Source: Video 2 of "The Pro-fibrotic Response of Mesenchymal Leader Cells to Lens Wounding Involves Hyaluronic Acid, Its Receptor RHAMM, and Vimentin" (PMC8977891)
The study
The authors perform mock cataract surgery on lenses from E15 chick embryos, removing the fiber cells and leaving the lens epithelium, with a subpopulation of mesenchymal cells, on its basement membrane capsule. Cuts let the explant be flattened into a star shape on a culture dish. They study hyaluronic acid (HA) and its receptors in the response to this wounding.

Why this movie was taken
It is the drug-treated half of a pair. The explant is cultured with 4-methylumbelliferone (4-MU, 400 µM), an inhibitor of HA synthesis; Movie 1 is the vehicle (DMSO) control. Single-panel, grayscale phase-contrast time-lapse with no fluorescent markers. The field includes the culture surface next to the explant, called the extracapsular zone. Imaging was set up on day 1 after injury and ran 24 h; 145 frames, so about 10 min apart if evenly spaced (interval not stated). No clock or scale bar.

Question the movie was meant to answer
How do cells at the explant edge behave on the adjacent culture surface when HA synthesis is inhibited?

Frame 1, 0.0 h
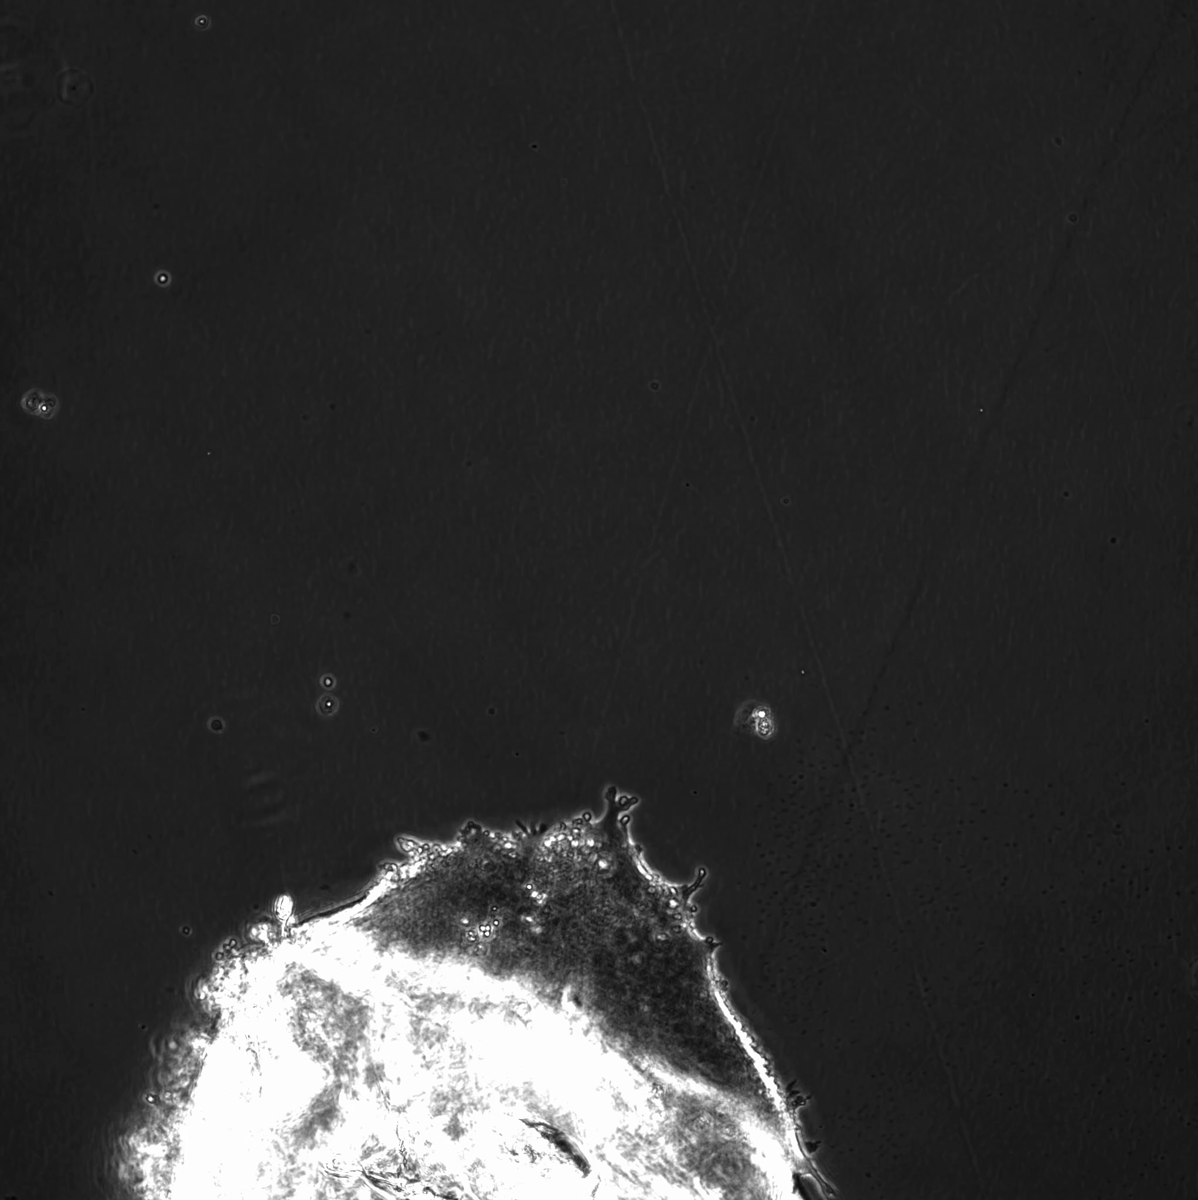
The system is a wounded lens epithelium, one cut flap of an E15 chick lens still lying on its basement membrane capsule. In the intact lens this epithelium is a quiet sheet pressed against the fiber cells. Removing the fibers and cutting the capsule gives it free edges and a stiff culture surface to move onto. In related lens injury models, resident mesenchymal cells gather at such edges, lead migration and can become myofibroblasts, a route to fibrotic posterior capsule opacification.

HA is made by synthases in the plasma membrane and extruded into the pericellular matrix, where receptors such as CD44 and RHAMM can link it to adhesion and motility. 4-MU limits this synthesis, largely by depleting the precursor UDP-glucuronic acid, so the movie probes whether edge cells can still leave and travel. HA already deposited may persist.

On day 1, the edge cells are active but have barely left the explant. Short, branched processes project from the flap's tip and side, probably the first probing by leader cells, while rounded, refractile cells or blebs crowd the margin. Behind them the thinner flap looks densely packed and continuous; the thicker tissue is too bright to resolve. The extracapsular zone is almost empty, with only scattered rounded bodies and one isolated cell or small cluster that seems partly spread.

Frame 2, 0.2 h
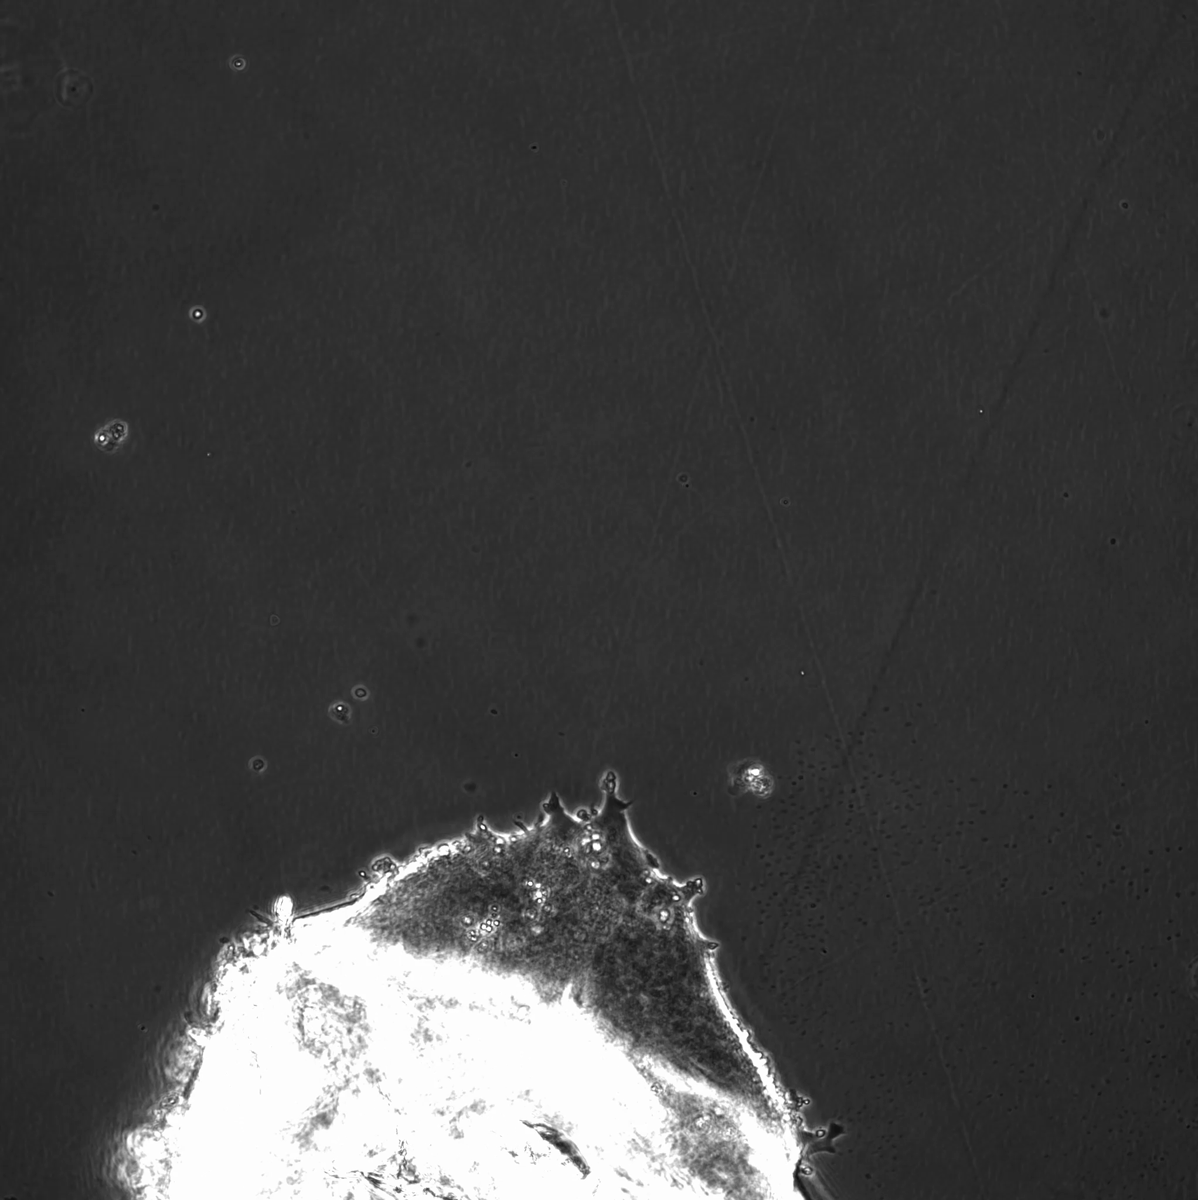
The edge cells are remodelling their protrusions quickly without yet gaining ground. Within about one frame interval, the branched process at the flap tip becomes a broader-based spike, a second pointed protrusion rises beside it, and the slender process on the flap's side shortens to a stub. Further down that side, a dark, flattened, angular protrusion or cell now reaches onto the dish. This turnover suggests that actin-driven extension and retraction still work in 4-MU, although it does not show whether these contacts can mature and support travel. The margin curves inward between the tip spikes, as expected if they grip the substrate while contractile tissue pulls between them, but tension is not measured here.

The isolated cluster beyond the flap, which I called partly spread, has shifted while marks on the dish stayed fixed. Several rounded bodies also shifted, so it is probably loose and drifting rather than a migrating pioneer. No cell has clearly detached from the explant and travelled away.

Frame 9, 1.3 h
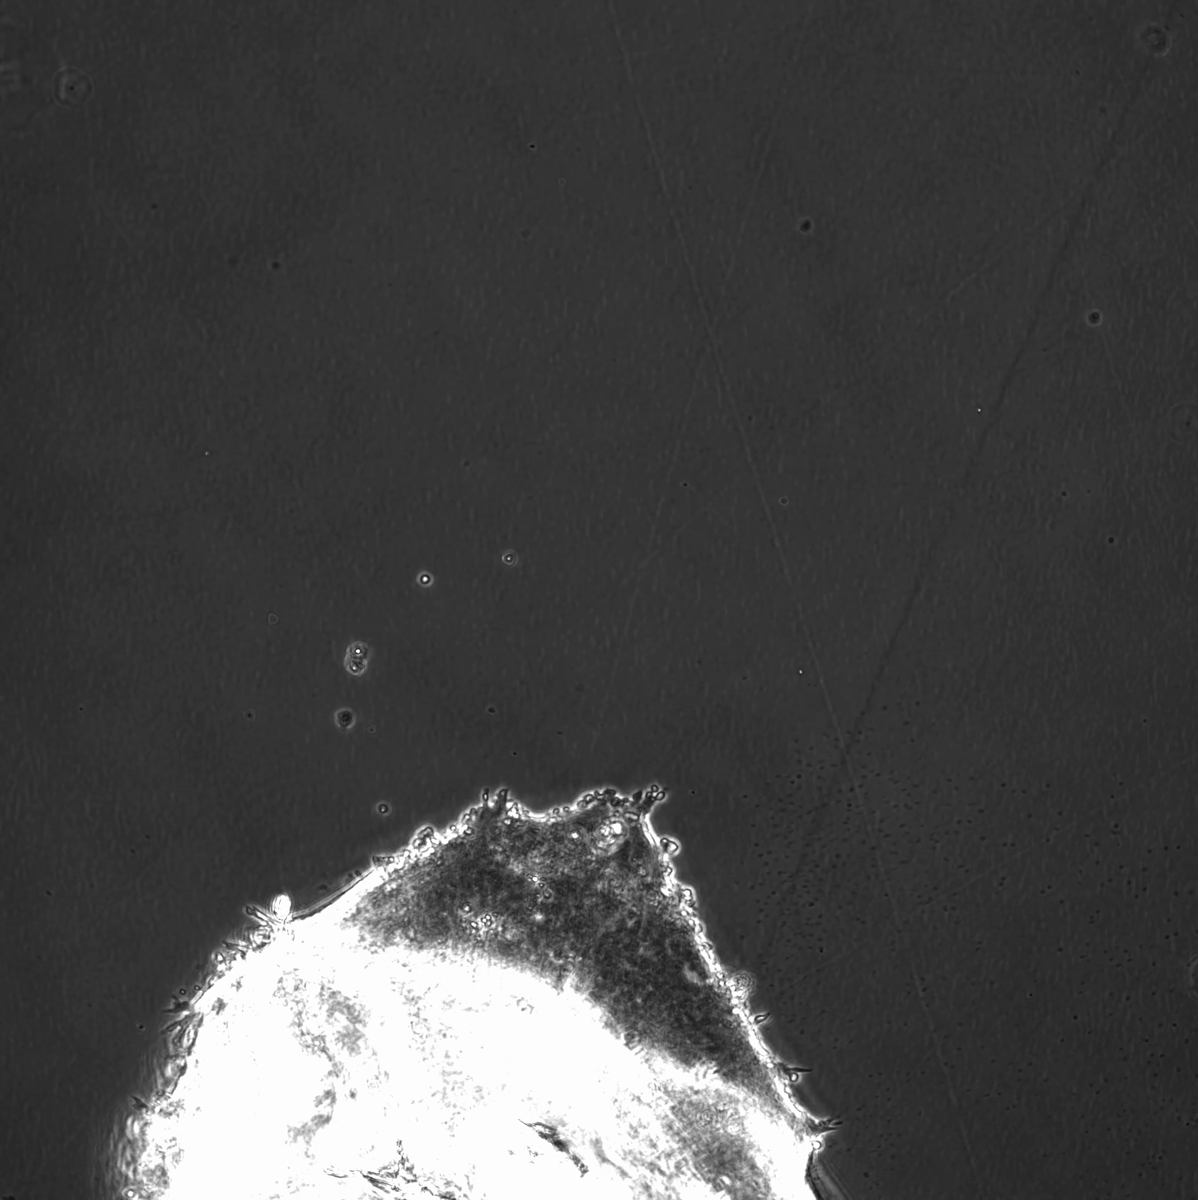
The edge cells grip and pull on the dish, but their hold does not last and the tip has gained no ground. One tip protrusion stretched into a long, thin spike within the first 20 minutes, then shortened and broadened into a short, branched stub; the upper margin around it filled a little outward, so the effort there was not wholly lost. Its neighbour leaned outward, so the pointed tip became a blunt edge held at two corners. At the flap's lower side corner, the dark protrusion drew the margin into a long, curved extension by about 1.0 h, then largely recoiled between 1.2 and 1.3 h. Recoil this quick suggests that contractile tissue outpulled its adhesions, although normal protrusion turnover could look similar, and only the DMSO control can show whether 4-MU is responsible.

New short spikes along both flanks show that protrusion continues. The loose cluster drifted onto the flap's side and lodged there, confirming that it was not a pioneer and adding to the rounded cells at that margin. No cell has visibly migrated away.

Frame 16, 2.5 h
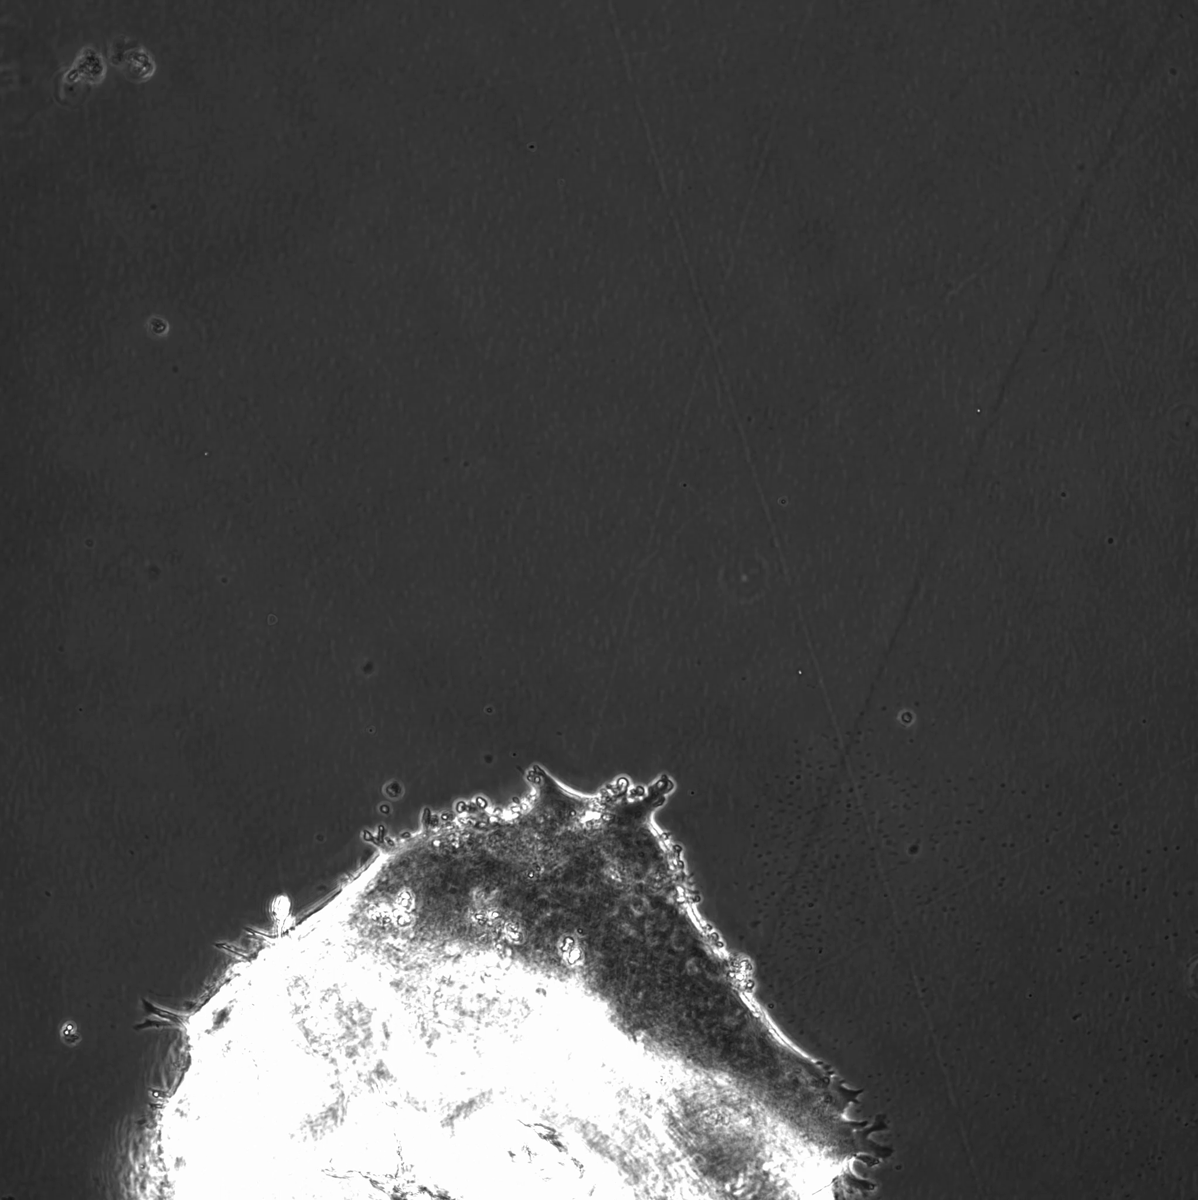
The edge cells have made their first gain that lasts beyond a single protrusion, at the flap's lower side corner, where I had described recoil. Two neighbouring extensions there at 1.5 h broaden until thin tissue spans between them; the notch separating them closes to a small gap by 2.0 h and is filled by 2.2 h. By 2.5 h the corner is a row of short, dark, flattened processes with sheet tissue right behind them. Several neighbouring cells probably share the load, so losing one contact no longer brings the whole corner back. The flank above now bows smoothly inward between this corner and the tip, consistent with contractile tissue stretched between anchors.

The tip still cycles. Its farther corner pulled in around 2.0–2.2 h and re-extended by 2.5 h, while the neighbouring protrusion grew into a long process by 2.3 h and then slimmed. Refractile bodies multiplied near the tip during the retraction and thinned out as it re-spread, perhaps cells rounding or blebbing under contraction. Thus spreading while attached continues in 4-MU, but no cell has visibly left the explant.

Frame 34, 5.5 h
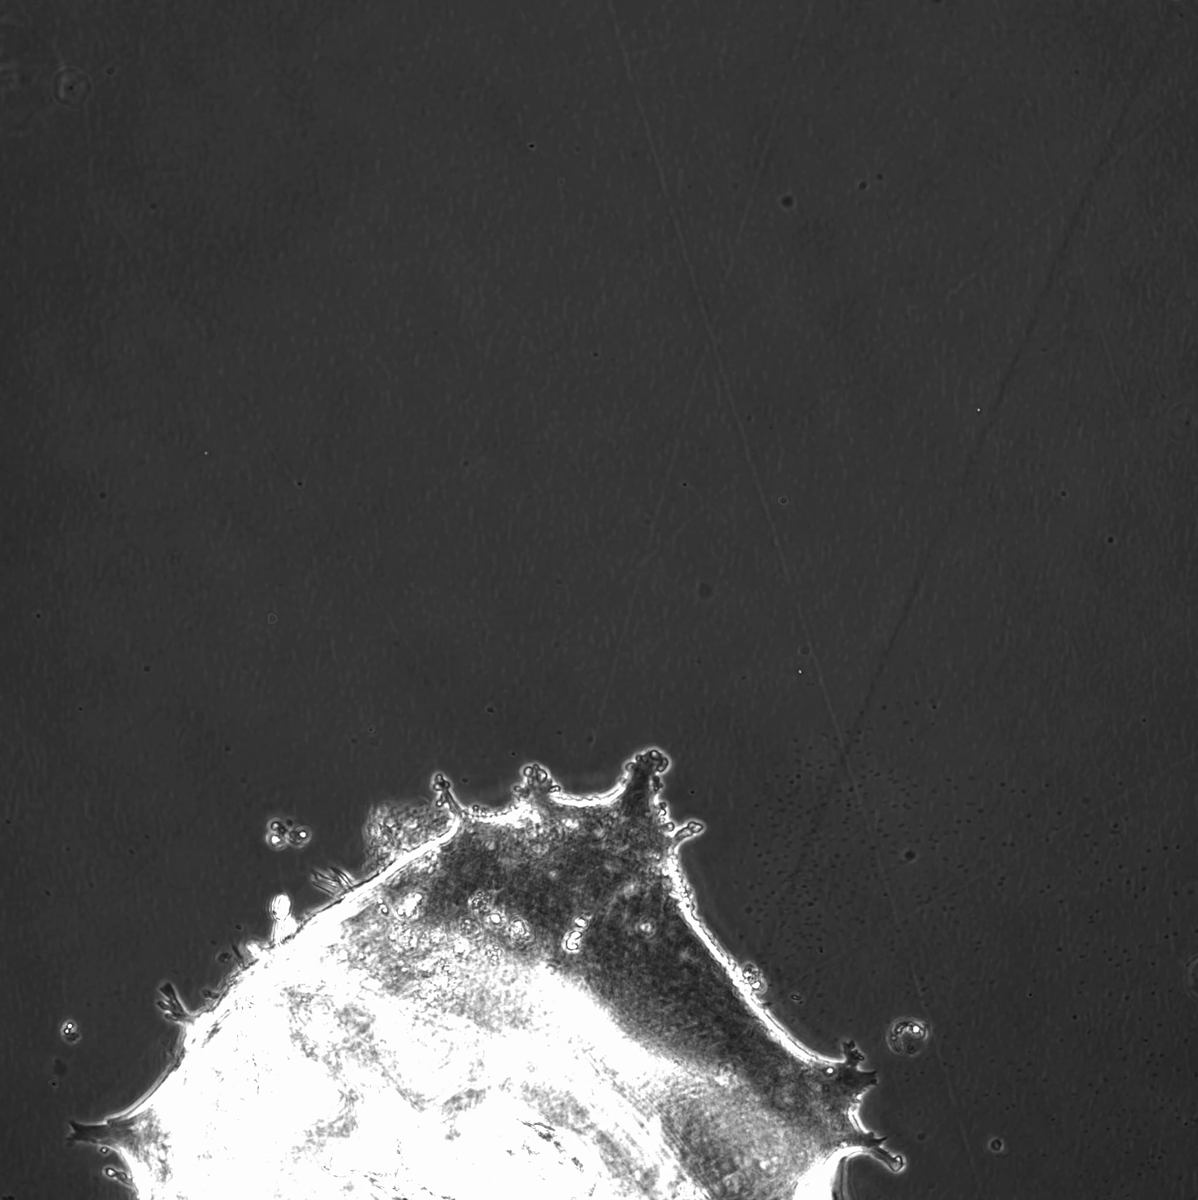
The edge cells are gathering the explant margin into discrete anchor points, and at the tip and lower corner these draw the attached sheet modestly outward. Along the tip, scattered short processes and beaded cells give way to a few spikes with smooth inward arcs between them, the pattern expected if contractile tissue pulls between adhesions. The farther tip corner shoots out its longest spike at 3.3 h, loses most of it by 3.5 h, reaches a long taper again at 4.0 h, then broadens into a blunt stub capped by rounded, refractile cells or blebs. The stub still lies ahead of the 2.5 h tip, so each spike fails but some of the ground is kept.

The lower side corner roughly doubles its earlier reach by 3.0 h, then slips back, keeping about half of the addition. On the opposite flank, the cells lost one dark process by 3.0 h, but by 4.5–5.5 h they had drawn out a tapered, more lasting anchor lower down, with tissue following into its base.

The cell cluster now beside the upper margin drifted in from the dish and lodged by 4.0 h, so it is not outgrowth. Anchoring and small attached gains therefore persist in 4-MU, but still no cell has visibly migrated free.

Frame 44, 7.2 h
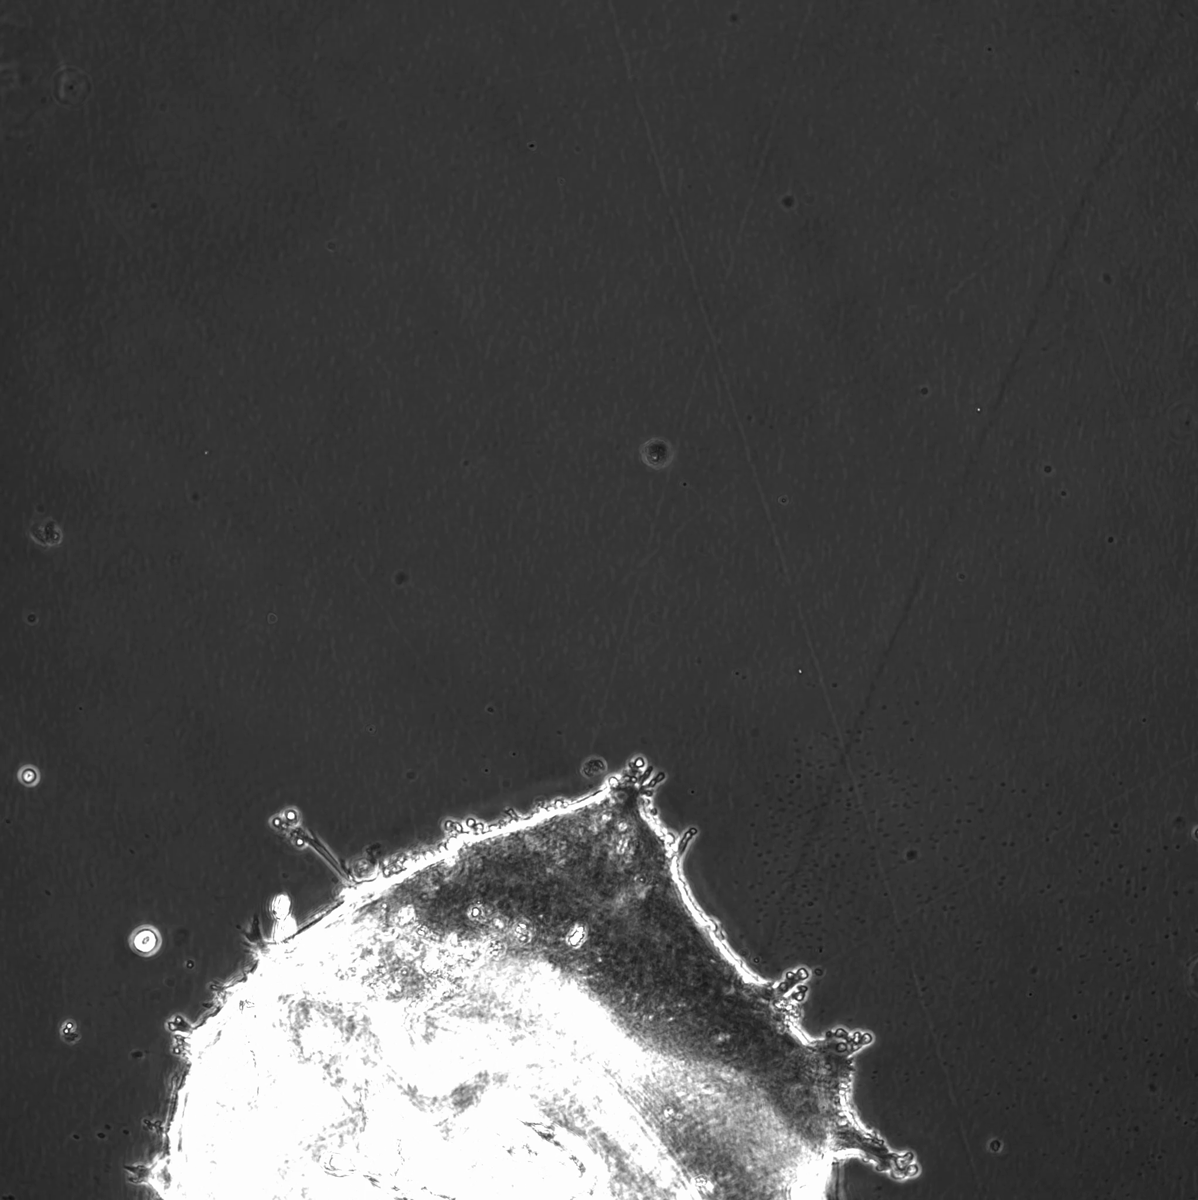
The explant margin is losing anchors faster than its cells can consolidate them, and contractile tissue is probably taking up the slack. On the upper margin, two tip spikes collapse between 5.5 and 6.3 h; the scalloped arcs straighten into a taut edge, leaving one pointed corner that keeps its ground. The tapered anchor low on the flank away from the lower corner, which I called more lasting, holds to 6.0 h but is gone by 6.2 h, and the margin springs inward. Tissue had followed into its base, so recruiting neighbours does not guarantee a firm hold.

Protrusion itself still works. By 6.8 h a cell on the upper flank has sent out a long, thin process that reaches a rounded cell cluster already resting on the dish; whether they adhere is unclear. The flank between the tip and the lower corner gains a beaded protrusion near its lower end, and the lower corner keeps its anchors. The failing step is thus more likely stable adhesion than extension, although 4-MU's role needs the control. Newly arrived rounded bodies drift in from the dish, so again no cell has visibly migrated free.

